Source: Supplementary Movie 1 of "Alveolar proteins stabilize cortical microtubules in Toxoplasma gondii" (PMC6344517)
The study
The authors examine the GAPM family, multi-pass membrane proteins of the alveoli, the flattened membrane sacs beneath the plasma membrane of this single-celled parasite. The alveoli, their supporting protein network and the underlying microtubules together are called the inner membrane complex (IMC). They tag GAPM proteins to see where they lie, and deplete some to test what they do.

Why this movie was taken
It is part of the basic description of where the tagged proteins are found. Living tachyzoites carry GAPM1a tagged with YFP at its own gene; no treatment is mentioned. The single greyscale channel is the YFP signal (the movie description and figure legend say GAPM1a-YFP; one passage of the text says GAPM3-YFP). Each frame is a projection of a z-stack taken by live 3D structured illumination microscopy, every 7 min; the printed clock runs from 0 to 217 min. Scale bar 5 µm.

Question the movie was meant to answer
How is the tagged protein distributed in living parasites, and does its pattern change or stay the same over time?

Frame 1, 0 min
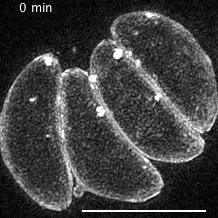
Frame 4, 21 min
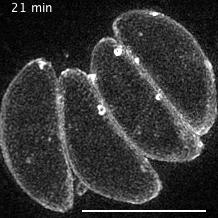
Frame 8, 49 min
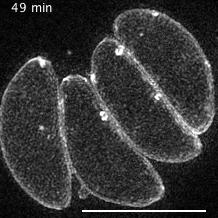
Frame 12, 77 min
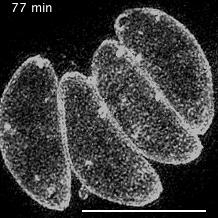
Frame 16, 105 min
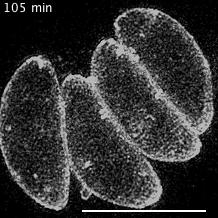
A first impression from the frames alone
GAPM1a-YFP spots lie outside all four parasites, in the space where their ends converge. Frames: small spots recur outside every cortex. Three lie almost in a row at 7 min, single spots appear at 14-28, 70 and 84 min, one sits just above the second parasite's end at 126-133 min, and only faint ones remain later. They are more localised than the dark background elsewhere. An alveolar membrane protein is not expected free in the vacuole. Inference: they could be alveolar membrane left in the residual body or its connections, vesicles shed from the parasites, or parts of the pellicle tips projected from another depth. The earlier notes do not discuss them. If this is the residual body, some GAPM1a escapes recycling after division, unlike GAP40 as cited in the notes.

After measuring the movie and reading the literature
Parasite membrane specks sit between cells, already reported
In the single vacuole filmed, tiny glowing specks carrying a parasite membrane protein sit outside the four parasites, in the space where one set of their ends comes together, and they resemble the travelling vesicles that an earlier paper had already described for the same tagged protein.

Toxoplasma tachyzoites in one vacuole stay joined at their basal ends through a residual body and thin tubules. The first reader saw GAPM1a-YFP dots where four parasites' ends converge, outside every cortex, and asked whether alveolar membrane remains there.

What the dots are cannot be decided here: the movie has no residual-body, actin or membrane marker, no depth and no untagged control. The only comparison available, three GAPM1a-AID movies, showed no clear puncta (0 of 3), though these are coarser.

The dots themselves are real. Between 0 and 112 min they occur in 11 of 13 separate time points. Later they occur in 13 of 15, but those peaks are less sure: most are narrower than SIM should resolve and the display is clipped. Over all frames but the duplicate, the gap gave 49 peaks, about seven times more area elsewhere gave one, and a matched notch none. At a looser cut it was 77 against 16, so the faintest peaks are partly noise. Early dots are roughly 100-160 nm wide, unlike the ~250 nm cortical rings. Frame 14 duplicates frame 13. Frames 8-10 probably repeat frames 5-7; this was not formally tested, and they are left out of the time-point counts.

The gap is probably basal: in Movie 7 a similar fan has its tubulin-bright apical ends on the spread side. This is inference.

The source paper displays the dots without comment. Fig. 1e prints the row of three, and Supplementary Fig. 1c shows GAPM and ISC3 fragments between converging ends. Text and supplement searches found no discussion of them.

The literature supplies the likely answer. PMC5375643 describes vesicles positive for endogenous GAPM1a-YFP outside the parasites, moving along F-actin between them, counted with and without cytochalasin D. It also describes maternal IMC collapsing into vesicles. Recycling of GAP40 out of the residual body (PMC4134349) does not conflict with some vesicles remaining there.

I put known GAPM1a vesicles in the residual body or its tubules at about 75%, projection from another depth 10%, debris 6%, reconstruction artefact 5%, tag-induced shedding 4%. What could be new is only presence for nearly two hours, perhaps 3.6, in one vacuole with no division visible; single dots cannot be followed at 7 min and the last division was not filmed. Fast SIM with an actin chromobody and SAG1, starting at a division, would settle it. This is a good observation of something already reported.

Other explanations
1. Pellicle tips or rings of a parasite at another depth, projected: about 10%. For: frames are z-projections; several late spots lie 5-8 px from the outline. Against: early spots are 9-20 px (0.4-0.8 µm) out with dark space between, are unresolved dots, and shift 1-18 px relative to a cortical ring between sampled frames; but the ring itself jitters about 3 px per frame, so small shifts mean little. Needs z-stacks.
2. SIM ghosts, noise or compression: about 5% for the early spots, more for many late ones. For: clipping, repeated frames, sub-resolution late widths, 16 control peaks at the loosest cut. Against: 0 in the matched notch at the main cut; offsets from the brightest ring vary (x -44 to -65); present before clipping and in printed Fig. 1e. Needs raw data.
3. Debris, autofluorescence or cleaved YFP: about 6%. For: no untagged control. Against: confined to the convergence.
4. Tag-induced aggregates or stress-shed membrane: about 4%. The authors concede tag artefacts for the rings. Not tested.

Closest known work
Nearest: PMC5375643 (passages opened; figures and videos not viewed; eLife 2017). Endogenous GAPM1a-YFP vesicles outside the parasites, tracked (Fig. 2B, Video 3), moving along Cb-labelled F-actin (Fig. 8B), counted with and without cytochalasin D (Fig. 8C); maternal IMC collapses into vesicles (Fig. 8A). Same protein, tag type and place. Differs: faster imaging with an actin marker. Left as new: at most, presence over hours in one vacuole with no visible division.
PMC4134349 (passages opened): GAP40 leaves the residual body and is recycled into daughters. Different protein.
PMC6744512 (passages opened): MIC2 vesicles and MyoA in the F-actin network; residual body as sorting station. Different cargo.
PMC4742064 (passages opened): GAPM and GAP40 in IMC formation; nothing on these spots in passages read.
PMC12503318 (found in a check, not opened): plasma membrane recycling in replication.

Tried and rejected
A loose outline covered the gap and missed the spots; a tighter one failed in many late frames; replaced by a per-frame threshold. Phase-correlation drift correction gave near-zero shifts against visible drift and was discarded. Linking spots between frames was rejected, so no speed or direction is claimed. A shifted correlation of frames 5-7 with 8-10 was not run: the call budget was kept for hand-in; frames 8-10 are excluded from the main counts instead. The GAP40 contrast was rejected: extracellular GAPM1a-YFP vesicles are already described, and recycling of GAP40 does not exclude vesicles.

